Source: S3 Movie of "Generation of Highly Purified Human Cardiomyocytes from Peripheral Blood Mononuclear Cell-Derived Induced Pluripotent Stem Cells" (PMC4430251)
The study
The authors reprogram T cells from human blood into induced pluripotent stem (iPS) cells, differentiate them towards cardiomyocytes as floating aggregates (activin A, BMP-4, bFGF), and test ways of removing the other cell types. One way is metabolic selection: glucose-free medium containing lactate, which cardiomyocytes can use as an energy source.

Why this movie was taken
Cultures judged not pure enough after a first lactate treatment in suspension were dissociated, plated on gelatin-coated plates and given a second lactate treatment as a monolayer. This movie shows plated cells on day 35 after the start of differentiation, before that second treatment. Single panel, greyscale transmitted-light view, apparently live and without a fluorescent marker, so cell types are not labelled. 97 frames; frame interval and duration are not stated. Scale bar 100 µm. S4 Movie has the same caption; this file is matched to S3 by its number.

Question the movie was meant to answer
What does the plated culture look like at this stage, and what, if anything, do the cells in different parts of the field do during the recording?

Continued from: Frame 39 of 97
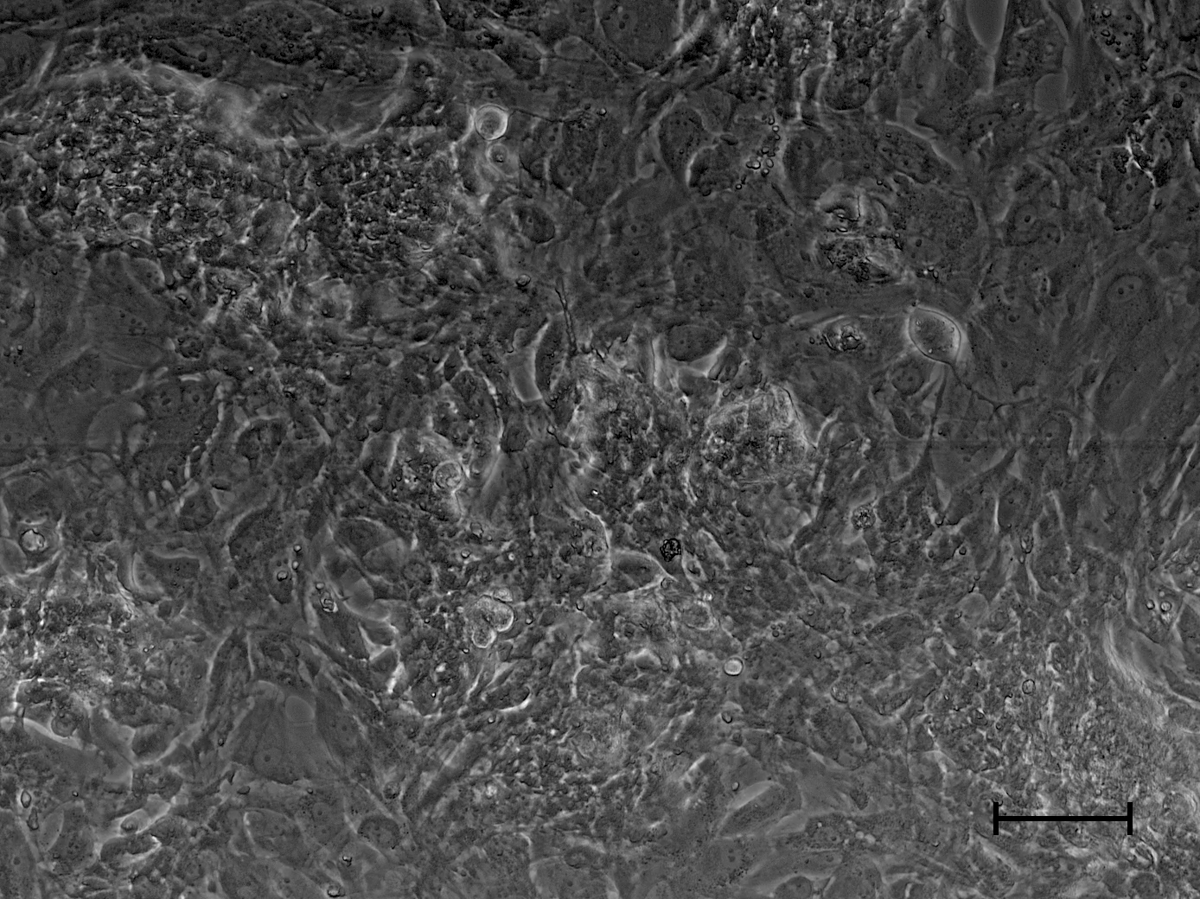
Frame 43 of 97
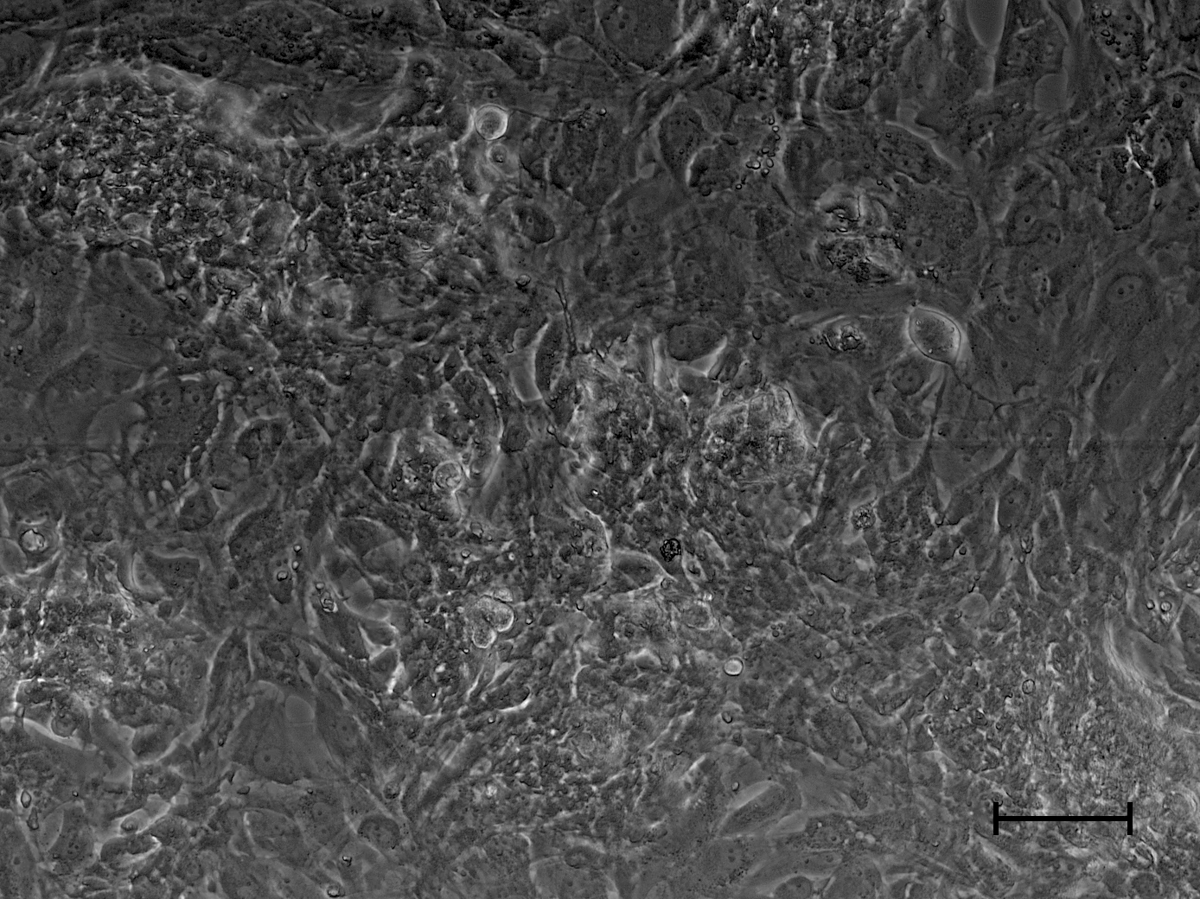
The beating cells stay in their resting phase, with no fourth contraction by frame 43. The mound, the clump and the paired granular patches hold their positions to within about a tenth of a micrometre. This does not break the rhythm, because the predicted onset window has only just opened.

The pause is shorter than the twitch. In the beats so far, movement stays above a tenth of its peak for about eight of the 13 to 14 frames, and the layer is truly still for only about four. Low calcium and little active force therefore probably mark only part of each cycle, while pacemaker currents bring the membrane slowly back to threshold. The complete recovery still argues against sustained contracture, as might follow calcium overload or energy failure. No other part of the layer beats during this pause, so there is still no sign of a second, independently timed pacemaker.

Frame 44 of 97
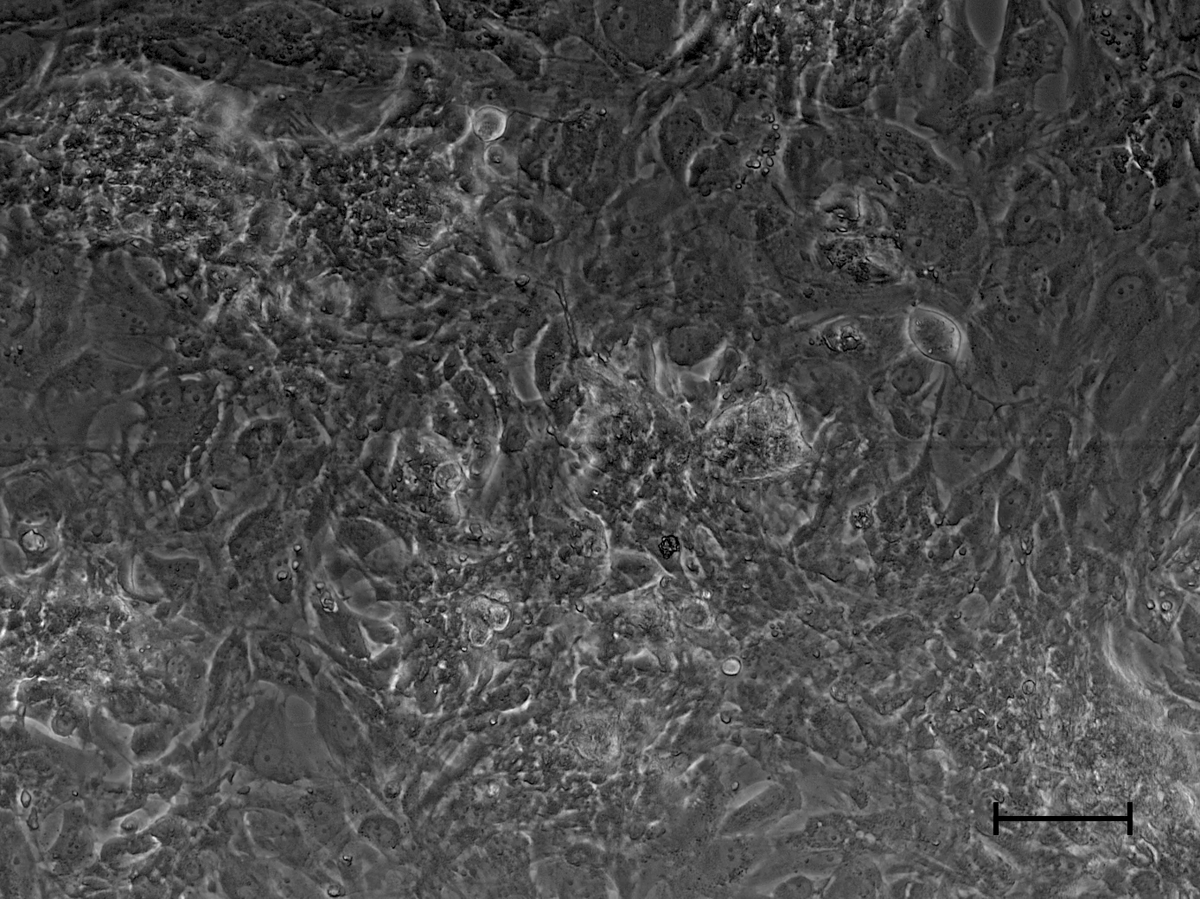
The beating cells fire a fourth twitch, inside the window predicted from the earlier spacing. From rest they reach about four fifths of their full shortening by frame 44, redrawing the mound's rim and curved edge. A frame is probably missing from the file at this step, so the rise is somewhat slower than it looks. Four onsets about 14 frames apart make a stable pacemaker the best explanation.

Compact patches at opposite ends of the layer, up to roughly 750 micrometres apart, all move in this step. In iPS-derived cardiomyocyte sheets, conduction runs at about 9 to 11 cm per second [PMC7844414], which would cover that distance in less than 10 milliseconds. Coupling therefore fits, but one step cannot reveal a leading site or exclude mechanical triggering.

The rounded cell moves nearly 2 micrometres towards the neighbouring patch, and the flat cell next to it nearly 3, as if passively pulled. The bright-rimmed cell and distant flat cells barely move, and no second rhythm is evident.

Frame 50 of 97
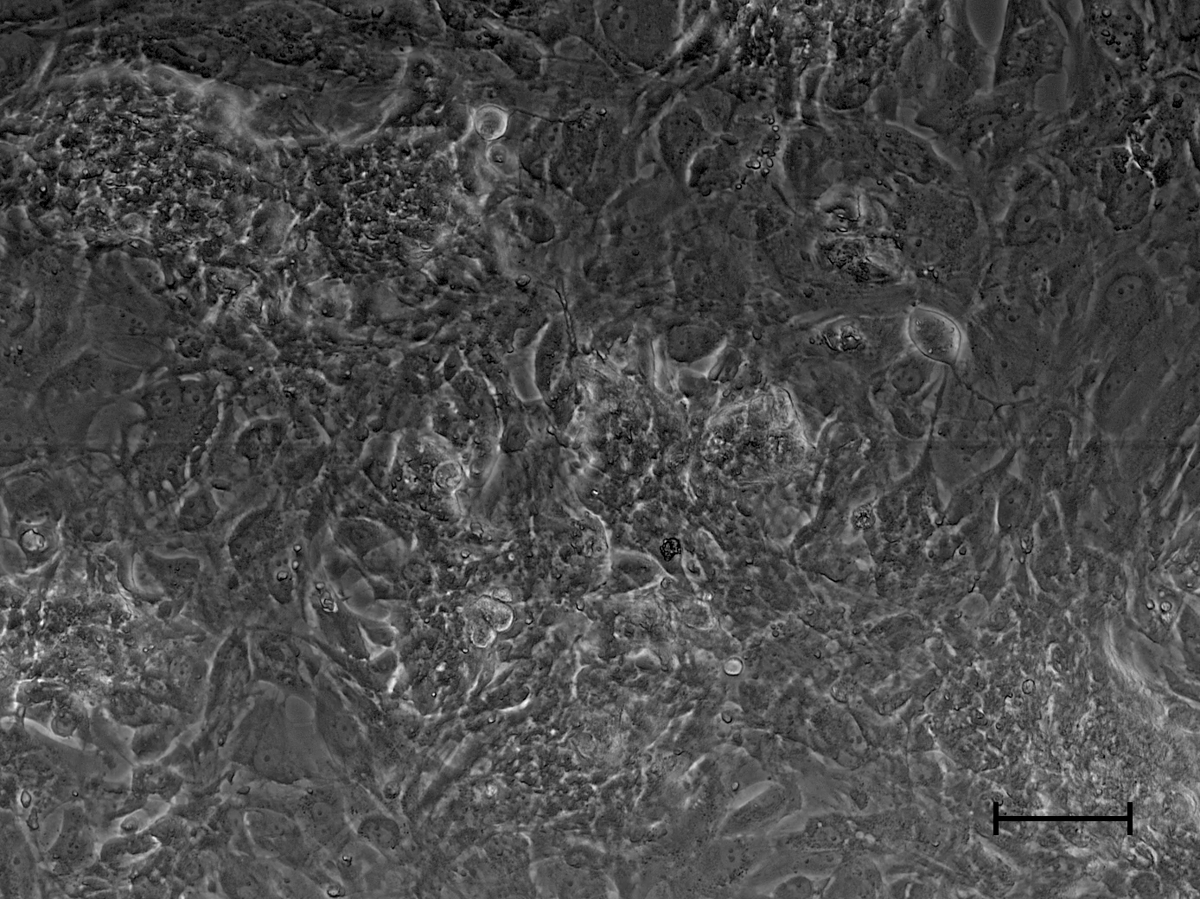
The beating cells reach full shortening around frame 46, hold it until about frame 47, and then lengthen gradually. About half the displacement remains in frame 49 and between a tenth and a fifth in frame 50, so the fourth twitch is almost, but not fully, over. A frame is probably missing just before frame 50, which makes the end of release look abrupt. Shortening exceeds half its peak for about five frames of each 13 to 14 frame cycle. The rise takes one to three frames and the release five or more, as expected if calcium release is abrupt but its removal by SERCA and sodium-calcium exchange is slower.

The patch beside the rounded cell relaxes ahead of the mound's upper cells: in frame 49 they keep about two fifths and nearly two thirds of their peak. The shared onset still fits coupling, with duration set locally. The rounded cell and bordering flat cells move back, supporting passive tugging. If the rhythm holds, the fifth onset should come around frame 57 or 58.

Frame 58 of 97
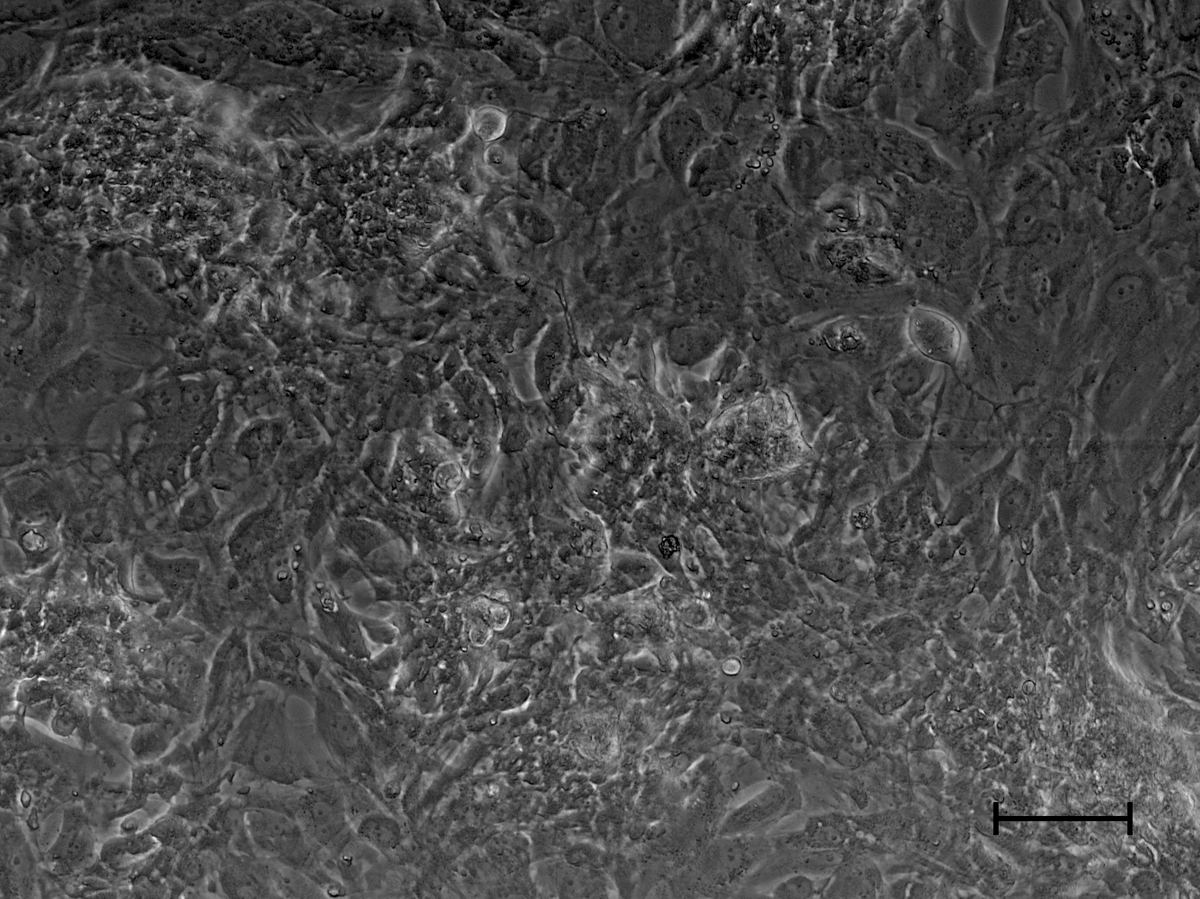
The beating cells settle to rest by about frame 53 and then fire a fifth twitch on schedule, so the rhythm has now held over four consecutive cycles. Shortening is already under way in frame 57, at about a quarter of its peak, and reaches about four fifths in frame 58, restoring the mound's sharp rim and curved edge. Such constancy suggests that pacemaker depolarisation and calcium handling recover fully between beats, with no skipped or extra beats.

The paired granular patches shorten in the same two frames, slightly behind the mound in frame 57. The deeper granular layer draws into a more distinct rounded contour and shrinks towards its own centre, so it probably contracts actively. The other compact patches, including those at the margins of the layer, do likewise. Repeated near-synchrony of so many separate sites fits one electrically coupled network. The bright-rimmed cell and distant flat cells hardly move, so contraction remains confined to part of the layer.

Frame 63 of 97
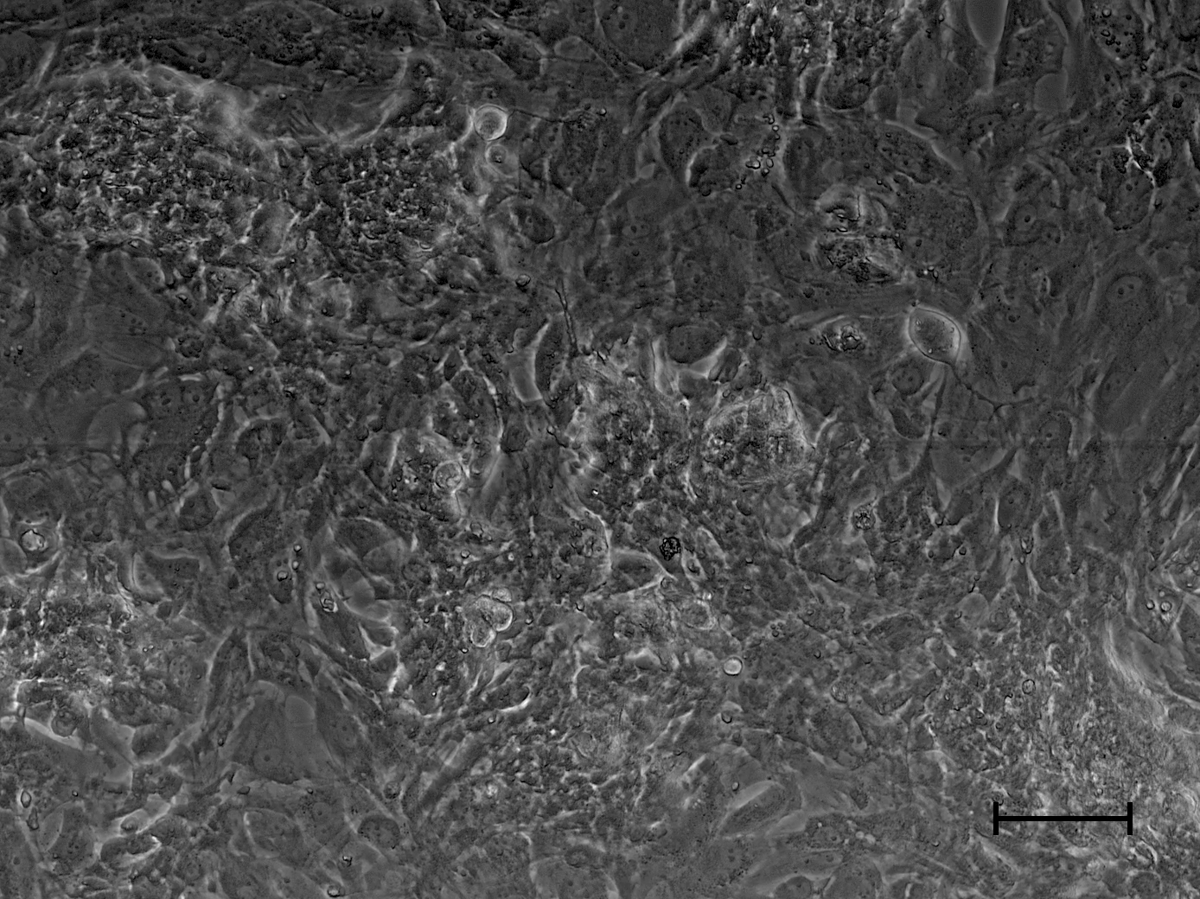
The beating cells hold full shortening around frames 60 and 61, then lengthen; about half the displacement remains in frame 62 and just under a third in frame 63, so the fifth twitch is not quite over. The shape repeats the earlier beats, with abrupt shortening and slower release, and the peak displacement is almost unchanged from beat to beat. Action potential duration and calcium removal by SERCA and sodium-calcium exchange therefore probably vary little, at this sampling.

The mound's upper cells again relax later than the patch beside the rounded cell. The deeper granular layer loses its rounded contour as it re-expands, in step with the other patches, and so is probably part of the same beating network. Flat cells bordering the paired patches, which the contraction had dragged by up to about 3 to 4 micrometres, move back as well, so strain clearly reaches them; those farther away stay still. The next onset should come around frame 71 or 72.

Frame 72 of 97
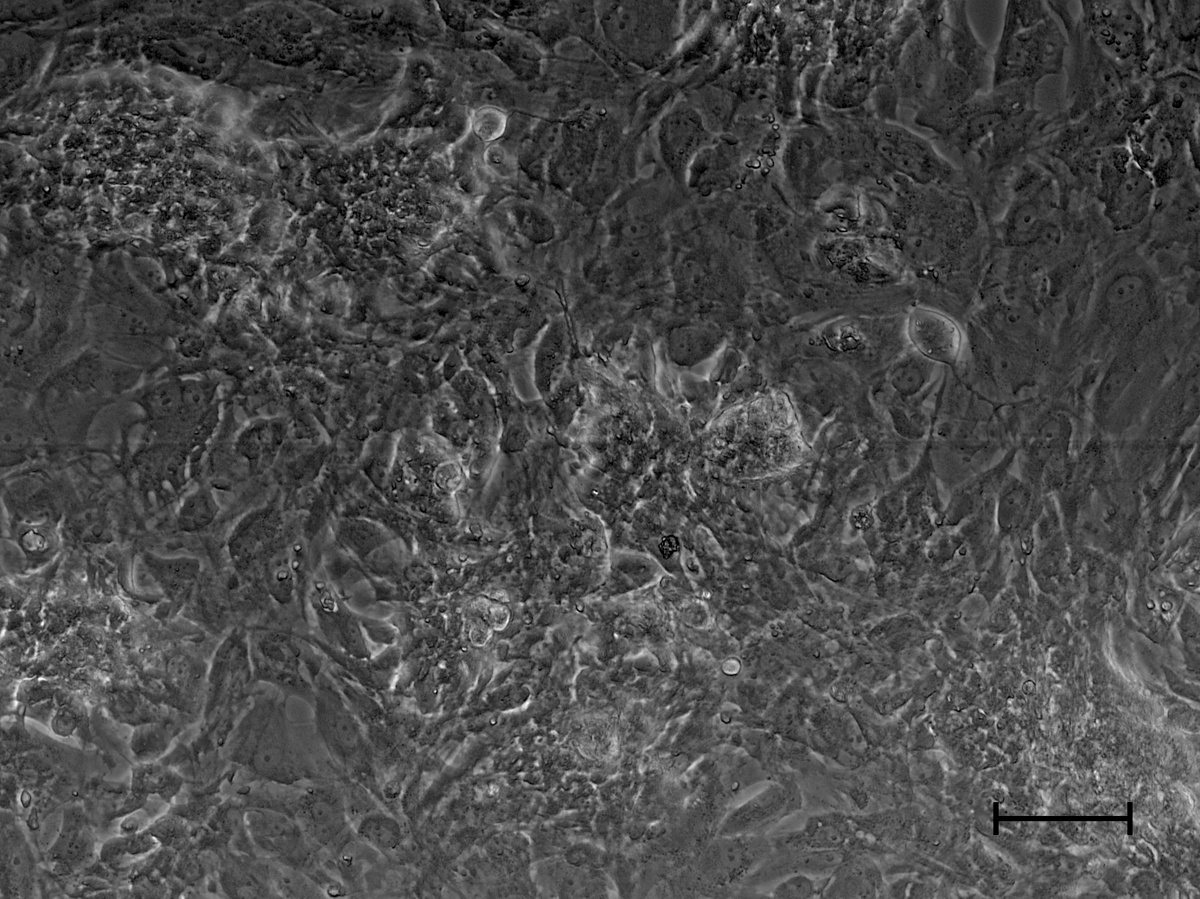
The beating cells finish relaxing by about frame 66 or 67, rest, and fire a sixth twitch on schedule. No extra beat interrupts the pause. Shortening appears in frame 71, at about a third of its peak, and reaches about four fifths in frame 72. The mound's rim and curved edge sharpen, and the deeper granular layer draws up its rounded contour again.

Patches that still start within a fraction of a frame of each other after five cycles must have rates matched to within about one per cent. Independent pacemakers would rarely agree so closely, so electrical coupling, probably by gap junctions through cells between the patches, is now the strongest explanation. Mechanical triggering remains open. In frame 71 the left patch of the pair lags: it has made about a quarter of its movement, the mound about a third, as in earlier onsets. It may be activated slightly later, or simply shorten more slowly.

The rounded cell and bordering flat cells are again drawn towards the contracting patch. The bright-rimmed cell stays still.

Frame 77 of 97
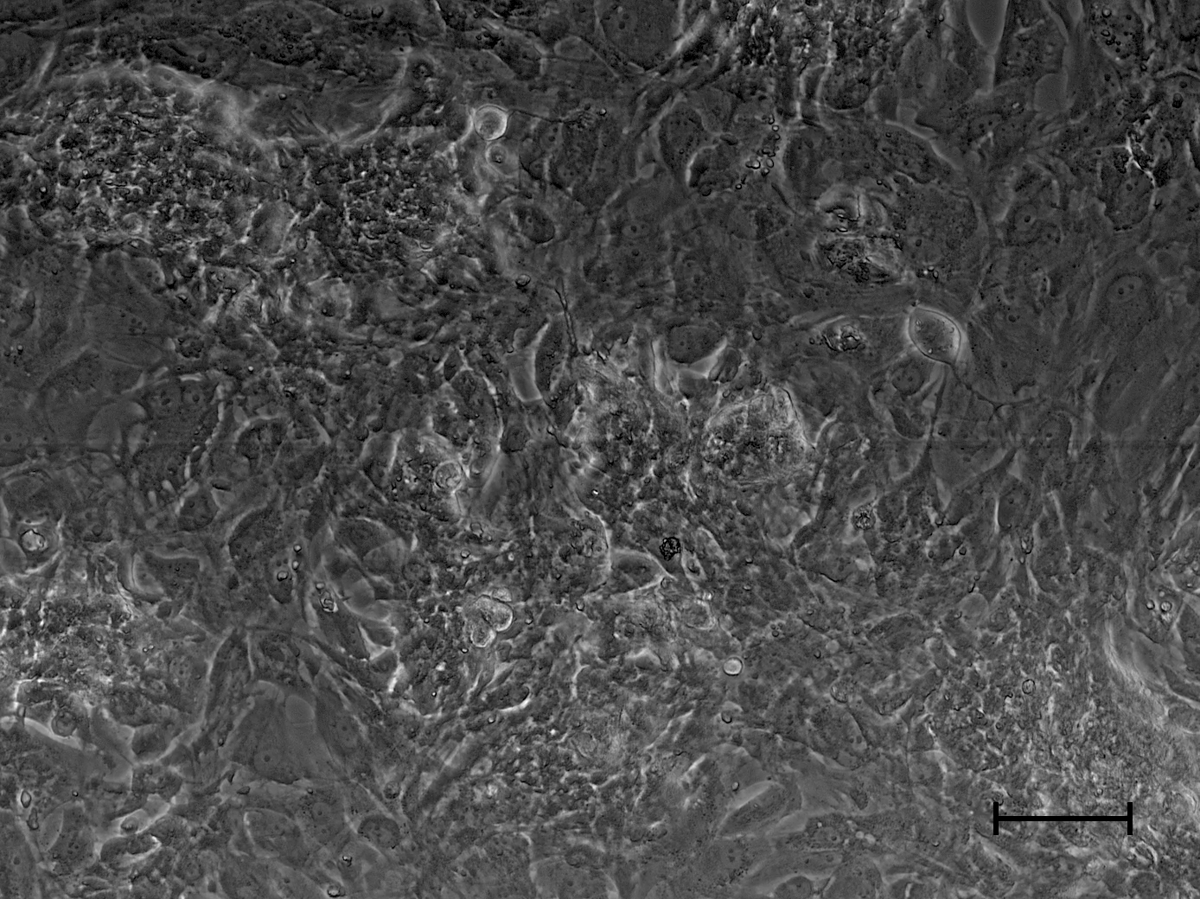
The beating cells peak around frame 73 or 74 and are well into relaxation by frame 77, with just under a third of the displacement left. Release runs steadily from frame 75, when about three quarters remains. This repeats the earlier time course, so calcium removal and crossbridge release show no obvious slowing over six beats, at this sampling.

The patches do not all release alike. In frame 77 the mound's upper cells keep about two fifths of their displacement and the patch beside the rounded cell about a fifth, the same difference as before. One shared excitation could still produce this if action potential duration, calcium handling or mechanical load differs locally.

The rounded cell and the flat cell next to it move back from the patch, and the flat cells on the other side of the pair do too. The zones between patches widen during contraction and narrow again now, which supports elastic recoil of passively stretched cells rather than contraction of their own. The next onset should come around frame 85 or 86.

